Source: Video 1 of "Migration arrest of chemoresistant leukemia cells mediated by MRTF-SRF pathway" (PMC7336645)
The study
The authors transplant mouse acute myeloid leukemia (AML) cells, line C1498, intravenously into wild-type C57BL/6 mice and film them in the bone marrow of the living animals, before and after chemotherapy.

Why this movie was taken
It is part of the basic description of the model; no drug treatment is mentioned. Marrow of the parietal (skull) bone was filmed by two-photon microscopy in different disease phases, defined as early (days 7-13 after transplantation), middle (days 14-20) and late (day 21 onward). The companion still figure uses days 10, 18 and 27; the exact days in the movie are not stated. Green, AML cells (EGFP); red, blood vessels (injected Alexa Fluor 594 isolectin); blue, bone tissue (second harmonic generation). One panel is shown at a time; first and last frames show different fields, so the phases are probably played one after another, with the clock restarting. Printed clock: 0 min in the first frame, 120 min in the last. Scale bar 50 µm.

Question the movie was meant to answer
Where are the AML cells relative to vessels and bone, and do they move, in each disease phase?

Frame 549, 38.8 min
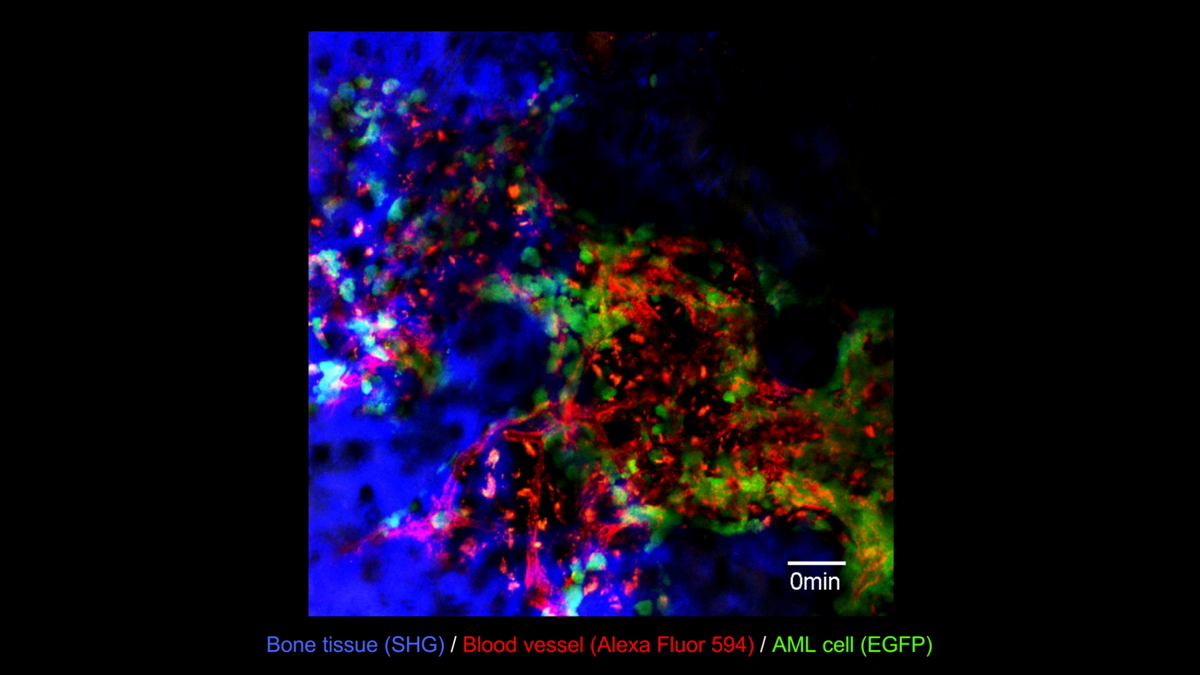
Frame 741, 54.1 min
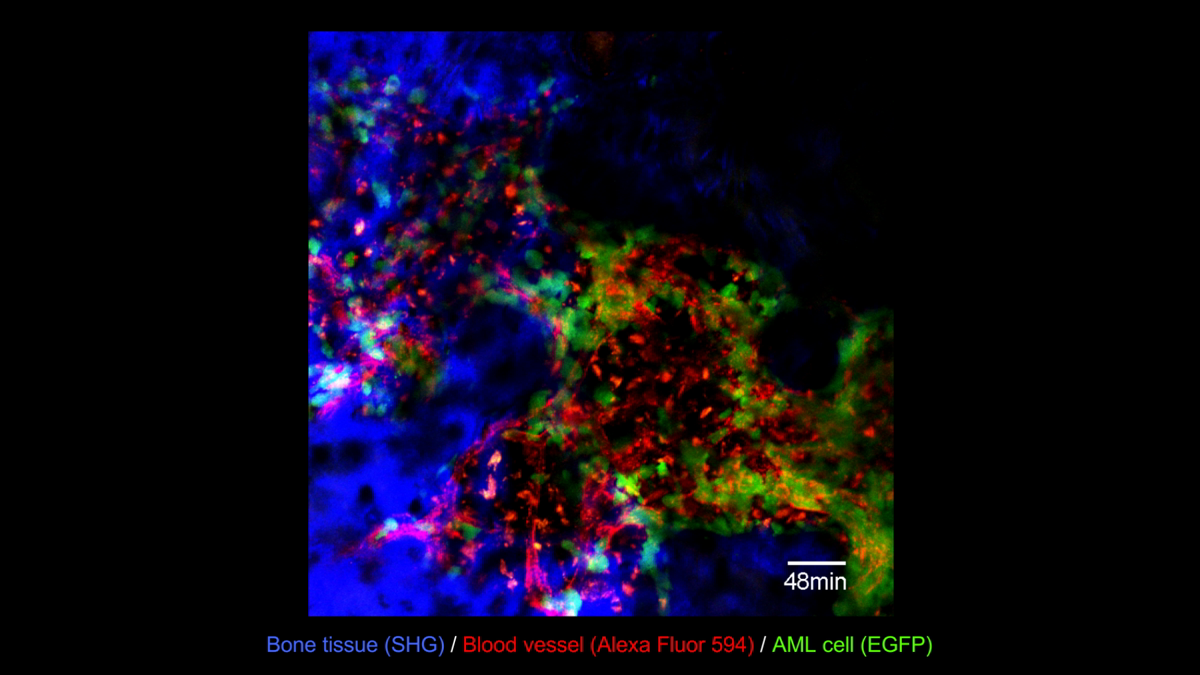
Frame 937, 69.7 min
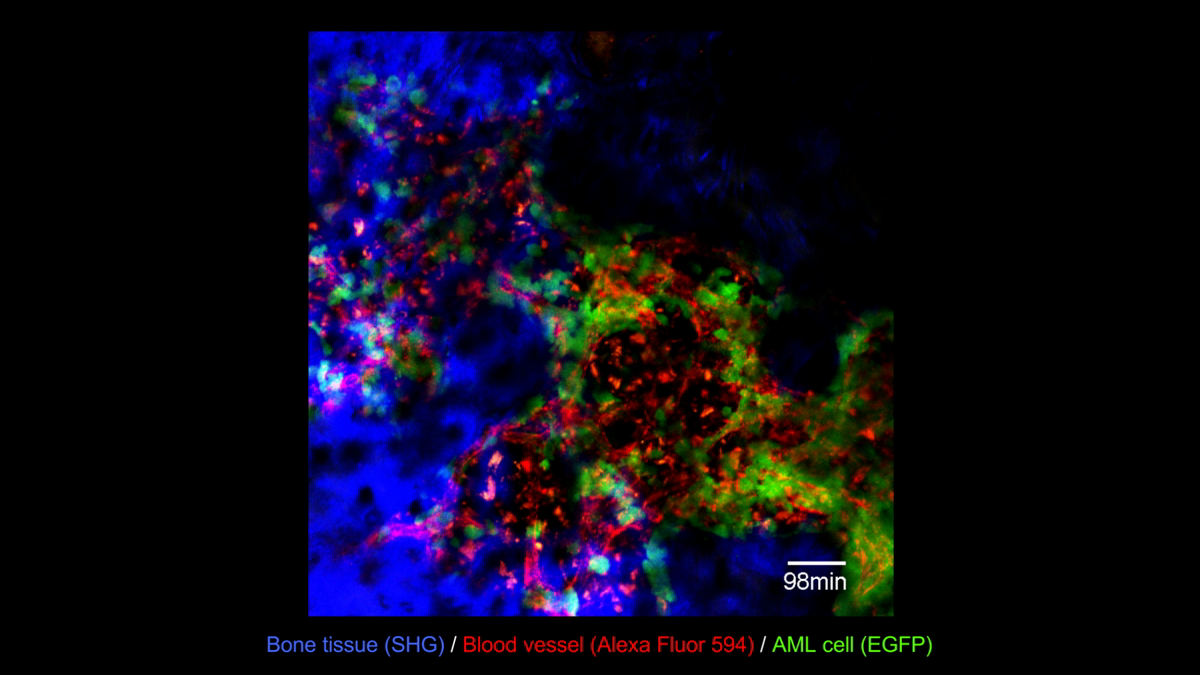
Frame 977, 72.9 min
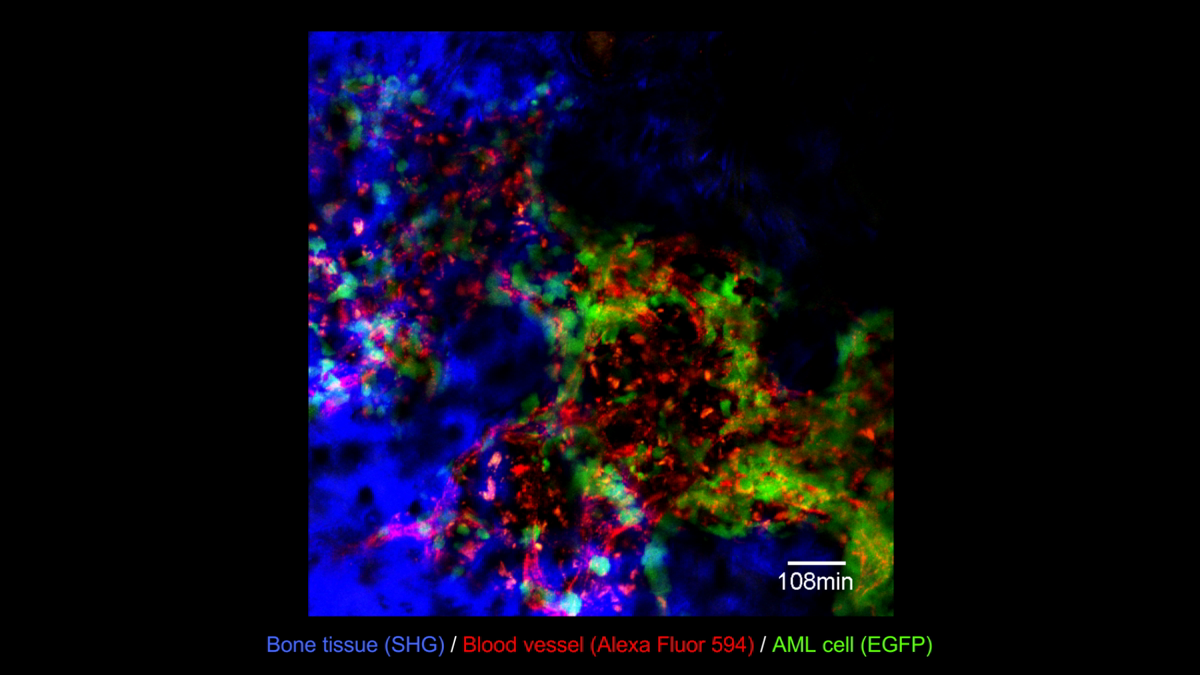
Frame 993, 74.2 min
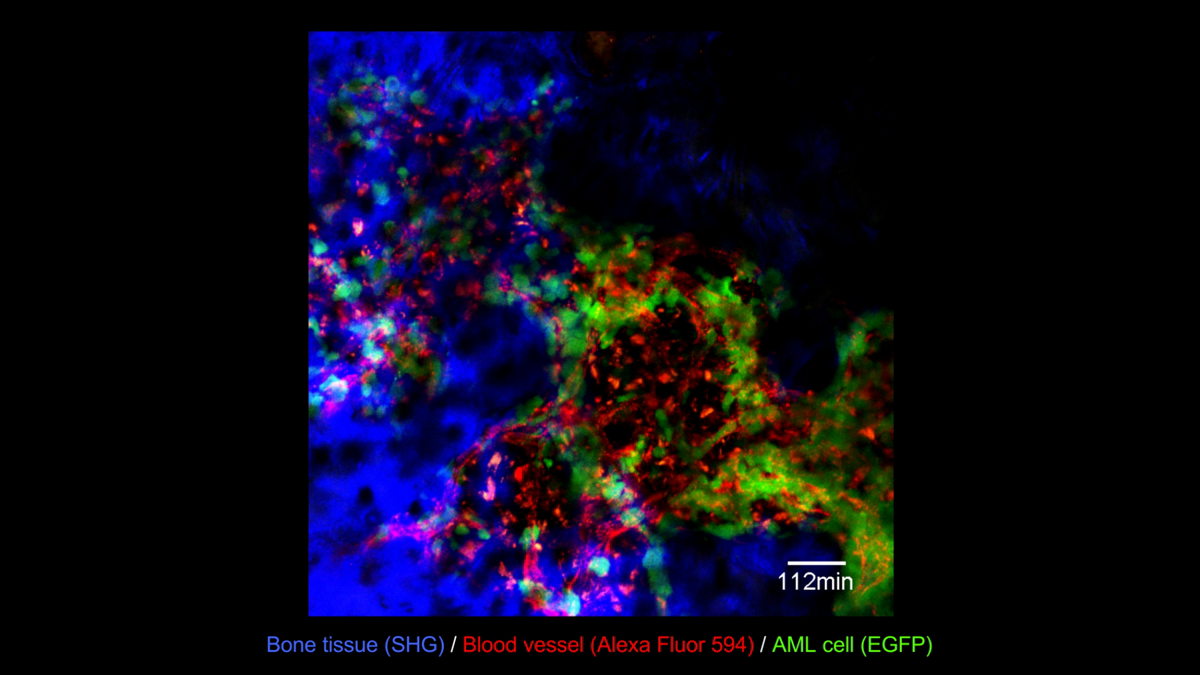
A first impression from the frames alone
AML cells complete a ring around a lectin-body-rich territory without filling it. Seen: at 0 min the border of the central marrow is loose. By about 94-120 min EGFP-bright bands outline it more sharply, while its interior, dense with lectin-bright bodies, stays sparse. The pocket beneath the branching vessel is similarly rich in lectin-bright bodies and poor in EGFP. Inference: AML density and lectin-body density may be inversely related, as if a host cell territory (for example macrophage-rich or normal haematopoietic tissue) resists entry, or as if AML cells prefer the edge. A host refuge under siege would be more interesting than simple incomplete filling. Bright EGFP could instead mask the bodies within the bands.

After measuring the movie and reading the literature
A thinly invaded marrow patch, not a refuge
In one day-18 leukemic marrow field, leukemia cells thicken around a patch under 0.1 mm wide that was already nearly empty when filming began, but they do not close a ring, one cell was followed walking in, and lectin-bright bodies are not scarcer where leukemia is dense.

First, what could not be tested. There is one field in one mouse, no depth stack, no marker for the lectin-bright bodies, and the day-18 still (Supplementary Fig. 1) could not be opened. Cause is therefore untested throughout.

On day 18 the leukemia fills this marrow unevenly. The central pocket is real: its green signal is about one fifth of that around it. It is not unique. Without fitting a shape, the largest AML-poor disk there has a radius of 40 µm, and others in the same marrow reach 37, 36 and 35 µm.

Over two hours AML does thicken around it, in 15 of 15 ways of drawing the border, and bands meet 24 of 36 directions instead of 14. But 12 of 36 stay open, so no ring is completed. Whether the edge sharpens depends on the drawing: contrast rises in 6 of 15 and falls in 9.

The proposed reason, a body-rich host territory that keeps AML out, is not supported. Across the marrow, bodies are not scarcer where AML is dense: 34-38 against 26-27 per 10,000 µm² with a loose detector, and no significant relation in 5 of 6 strict tests. The exception is the brightest bodies at the start. Synthetic bodies are recovered in 84-98% of cases, so the bands do not hide them. In favour of the first reader, the strict detector does find the pocket richer in bodies than AML-dense marrow in 6 of 6 comparisons, though from only 6-16 bodies.

Entry is possible: of 12 tracks near the border, 1 went in and none out. That is too few to say whether entry is hindered, and the count of compact cells inside did not rise (1.7 to 1.2).

The best account is patchy growth along vessels. AML signal climbs with diffuse lectin signal, of which the pocket has less, and the paper reports AML movement along vessels, with over 60% of cells within 5 µm of them. This is incomplete: at equal lectin signal the pocket still has only about 25-40% of the AML signal found elsewhere. Local patchiness or depth may supply the rest.

Patchiness itself is in print: in another AML model, dense patches sit beside marrow with sparse AML cells (PMC5766835). What is left is a local detail in one field, with a weak, leaky sparing not excluded. The other two movies cannot test it.

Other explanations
1. A macrophage-rich or normal blood-forming territory hinders AML entry (about 12%). For: emptier than vessel-matched marrow in 8 of 8 bins, strict bodies denser inside in 6 of 6 comparisons though from 6-16 bodies; 67% of 24 interior bodies have a match after about 2 h vs 8% by chance; only 1 of 12 tracks enters. Against: no inverse relation over the marrow in 5 of 6 strict tests, and loose density higher within AML; entry is seen. No cell-type marker.
2. Depth or optics: pocket deeper, or its AML outside the stack (about 15%). For: stack range not given in the text read; interior lacks bone signal. Against: bodies and vessels inside are bright and sharp; projection. Cannot be excluded.
3. Unlabelled structures such as fat cells or lumen (about 5%): some round black holes are seen, but small.
4. EGFP hides bodies in the bands: refuted by channel separation and 84-98% recovery of synthetic bodies.
5. Drift or splice: unlikely. Drift under 1 px; the annulus trend is already present at 0-104 min in 15 of 15 placements (r 0.61-0.96), before the jump at frames 982-991.

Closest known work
Nearest: PMC5766835 (opened by search terms; figure not seen), MLL-AF9 AML in mouse marrow. Same: in partly infiltrated mice AML cells 'clustered in patches of highly infiltrated areas, whereas the remaining BM space contained only sparse AML cells' (Fig. 2F); healthy blood cells are lost locally. Differs: other AML line; lectin-bright bodies and a 2-h thickening around a gap are not described in the passages read. What is left as new is only this local detail in one field.
PMC7336645 (source, opened): AML along vessels.
PMC6446728 (opened): AML cells motile, explore marrow; no spared territory in passages read.
PMC5598545 (opened): isolectin B4 used as endothelial marker; poorly perfused areas in AML xenografts. Differs: concerns vessels, not AML exclusion.
PMC5802720 (opened): AML displaces normal progenitors; whole-marrow counts in passages read.
PMC8884913 (opened; abstract): depleting marrow macrophages increases AML growth; no spatial exclusion in the passage read.

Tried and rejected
- Masking of bodies by EGFP: refuted.
- Inverse AML/body relation: two detectors, three thresholds, tiles; 1 of 6 strict tests negative.
- My own earlier statement that contrast does not rise: narrowed, since it depends on placement (6 of 15 rise, 9 fall).
- My reliance on the void being in the lowest 1%: weakened by the unfitted disks.
- Day-10 and day-27 body tests: negative, but contaminated by green on displayed bone.
- First cell tracking before 94 min jumped 36 px and was discarded; an independent linking found the same single entrant. Only 12 tracks of compact cells; cells in dense bands merge and are not tracked.

